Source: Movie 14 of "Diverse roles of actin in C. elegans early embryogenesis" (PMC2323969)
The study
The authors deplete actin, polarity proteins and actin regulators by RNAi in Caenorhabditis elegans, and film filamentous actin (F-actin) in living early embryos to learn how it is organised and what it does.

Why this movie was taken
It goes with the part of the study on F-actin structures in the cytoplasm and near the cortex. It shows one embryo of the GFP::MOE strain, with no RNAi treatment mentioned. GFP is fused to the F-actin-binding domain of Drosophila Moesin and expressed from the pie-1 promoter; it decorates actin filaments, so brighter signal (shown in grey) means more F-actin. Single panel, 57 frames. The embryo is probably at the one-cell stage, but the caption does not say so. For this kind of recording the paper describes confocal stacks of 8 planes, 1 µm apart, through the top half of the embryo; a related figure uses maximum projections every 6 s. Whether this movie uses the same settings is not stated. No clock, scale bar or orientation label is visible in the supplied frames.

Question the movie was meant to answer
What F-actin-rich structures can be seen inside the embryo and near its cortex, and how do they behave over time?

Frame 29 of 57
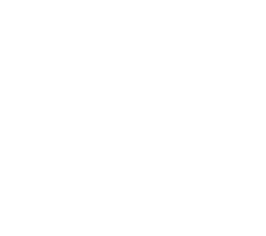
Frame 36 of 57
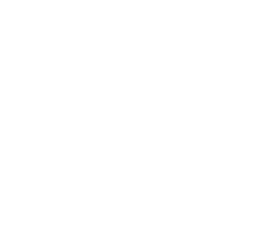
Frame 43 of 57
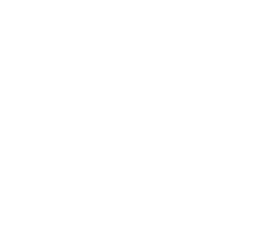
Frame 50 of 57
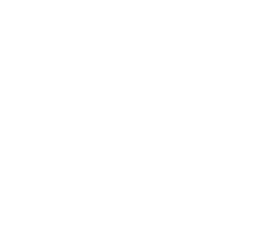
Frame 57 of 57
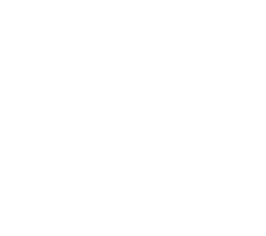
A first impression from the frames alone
Comet heads turn nearly at right angles while the old tail stays in place as a record of the track. Seen: the straight deep streak of frame 41 becomes an L in frame 42, with the older arm dim and unmoved, and the older arm is gone by frame 43. The inner upper streak points inward in frame 45 and by frame 47 has a brighter head on a new, nearly perpendicular stretch. A U-shaped remnant at frame 17 looks similar. Known from other systems: Arp2/3 comet tails often stay fixed relative to the cytoplasm while the cargo advances. Less expected is how abrupt the turns are, since gradual drift in tail asymmetry would give smooth arcs. Inference: the head may hit an obstacle such as a yolk granule or membrane, or lose its tail and break symmetry again in a new direction.

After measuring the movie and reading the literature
Actin comets in worm embryo bend strongly
In one movie of a worm embryo, three moving actin comets bent by about 70 to 130 degrees within roughly one frame, and in two of the three the older part of the tail stayed nearly in place while it faded.

Two limits come first. These movies cannot show that a turn is abrupt, because the deep comet advances about its own tail length per frame and the images are probably maximum projections. They cannot show why a comet turns, because no cargo, yolk or membrane is marked.

Actin comets are small streaks of F-actin that move through the C. elegans zygote. The first reader named three that seemed to turn at right angles while the old tail stayed still. All three do bend strongly, but the old arm stays nearly fixed in only two of three.

In the deep comet, the straight streak of frame 41 becomes an L in frame 42. The arm axes differ by about 84 degrees, or 72 degrees end to end on a traced ridge. The old arm shifts 0.5-0.8 pixel in three of four bands, 1.7 in the fourth, and fades to near background by frame 43. However, its largest local turn is 43 degrees, no sharper than a rounded arc elsewhere in the embryo, and its new arm then changes shape. The upper comet of frames 15-18 is the best case: a 131 degree U with a fading old arm that shifts 1.7 pixels at most. The inner upper comet bends 93 degrees, but its old arm moves about three pixels, it slows before turning, and another comet lies close.

Among seven comets traced in this embryo, chosen by eye, five reach an end-to-end bend of at least 70 degrees; only two have a local turn that large, and only one of those also has a fixed old arm. Bending is therefore a range, not a separate class of sharp turns.

One comet in the nmy-2(RNAi) movie and one in the par-1(RNAi) movie also turn strongly by eye. A fixed tail was shown in neither, and the par-1 streak shifts. The arx-1(RNAi) movie and Movie 6 were not viewed closely enough to be tests.

My explanation, at 70%, is ordinary actin-driven motion with weak directional stability and a mostly anchored, short-lived tail. That actin assembly drives these particular comets is inferred. Obstacles and renewed symmetry breaking remain possible.

The source paper already calls comets curvy, curly and without consistent direction, citing this movie, and Figure 4A shows one changing direction. Turning along comet tails has been measured and modelled for baculovirus. What remains new is a few bend angles and the fading old arm in two comets: a new case of a known kind, of low interest.

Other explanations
1. Obstacle deflection (yolk, membrane, spindle): case 3 and the par-1 turn lie near the cortex; cases 1 and 2 lie inside and no obstacle is marked. Untested. About 12%.

2. Tail loss and a second symmetry breaking: predicts slowing, a bright spot at the corner, then a new tail. Case 2 fits (5.8 px step before the turn; brightest point at the corner in f46). Case 1 does not (steps 12.8, 15.0, 14.6 px through the turn), nor does case 3 show a stop (4.5, 7.1, 6.0 px). About 9% as the general cause.

3. Two comets crossing in projection: unlikely in case 1 (continuous L, one head before and after) and case 3; possible in case 2, where a second spot lies close (about 20% for that case). About 5% overall.

4. Whole-streak rotation or flow: not supported for the old arms of cases 1 and 3, which shift mostly under 1 px and at most 1.7 px. It is not excluded for case 2, and case 1's new arm also changes shape. About 2% as the sole cause.

5. Imaging artefact: no duplicated frames; the 80 ms exposure in Methods is for cortical stacks and this movie's settings are unstated. About 2%.

The first reader's argument that drift in tail asymmetry would give smooth arcs cannot be tested here: case 1 advances 13-15 px per frame, about its own 14.5 px tail length.

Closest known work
Nearest: PMC2323969 (source, opened). Same movie; comets are already called curvy, curly and without consistent direction, and Fig 4A shows one turning. Left as new: bend angles of about 70-130 deg in three comets, and a nearly fixed, fading old arm in two of them.

Nearest outside the source: PMC3891563 (opened, passages). Baculovirus actin comets: angular divergence of 200 nm tail segments (22.0 +/- 24.4 deg) and simulations with straighter tethered and very tortuous untethered tracks. Same: tail shape used as track record, turning as a property of actin propulsion. Differs: virus, cultured cells, electron microscopy.

PMC2738636 (opened, passages): symmetry breaking and smooth or pulsatile motion of beads in vitro; no right-angle turns in the passages read.

PMC3335856 (opened, keyword search): cites the source paper, no comet text found. PMC7279410 (opened, keyword search): no mention of comets.

Title and opening only: PMC11076292 (mitochondrial comet tails) and PMC3486854 (beads with actin tails). The search covers openly licensed papers only.

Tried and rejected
Embryo drift (0.2 px or less in seven frame pairs) and duplicated frames (none) as causes of the L: rejected. Fixed old arm in all three cases: fails in case 2. Sharp corner in all three cases: not shown in case 1 by local turn angle. Slowing before the turn: absent in cases 1 and 3, present in case 2. A brightest-pixel check on the streak outside the embryo jumped by up to 4 px between frames because that streak is extended, so it was no use as a fiducial. The automatic search for elongated objects in other movies was swamped by cortex and furrow and not used. The f49 top-left trace had wrong endpoints and was discarded. No speed in um/s was derived because frame interval and pixel size are unstated.

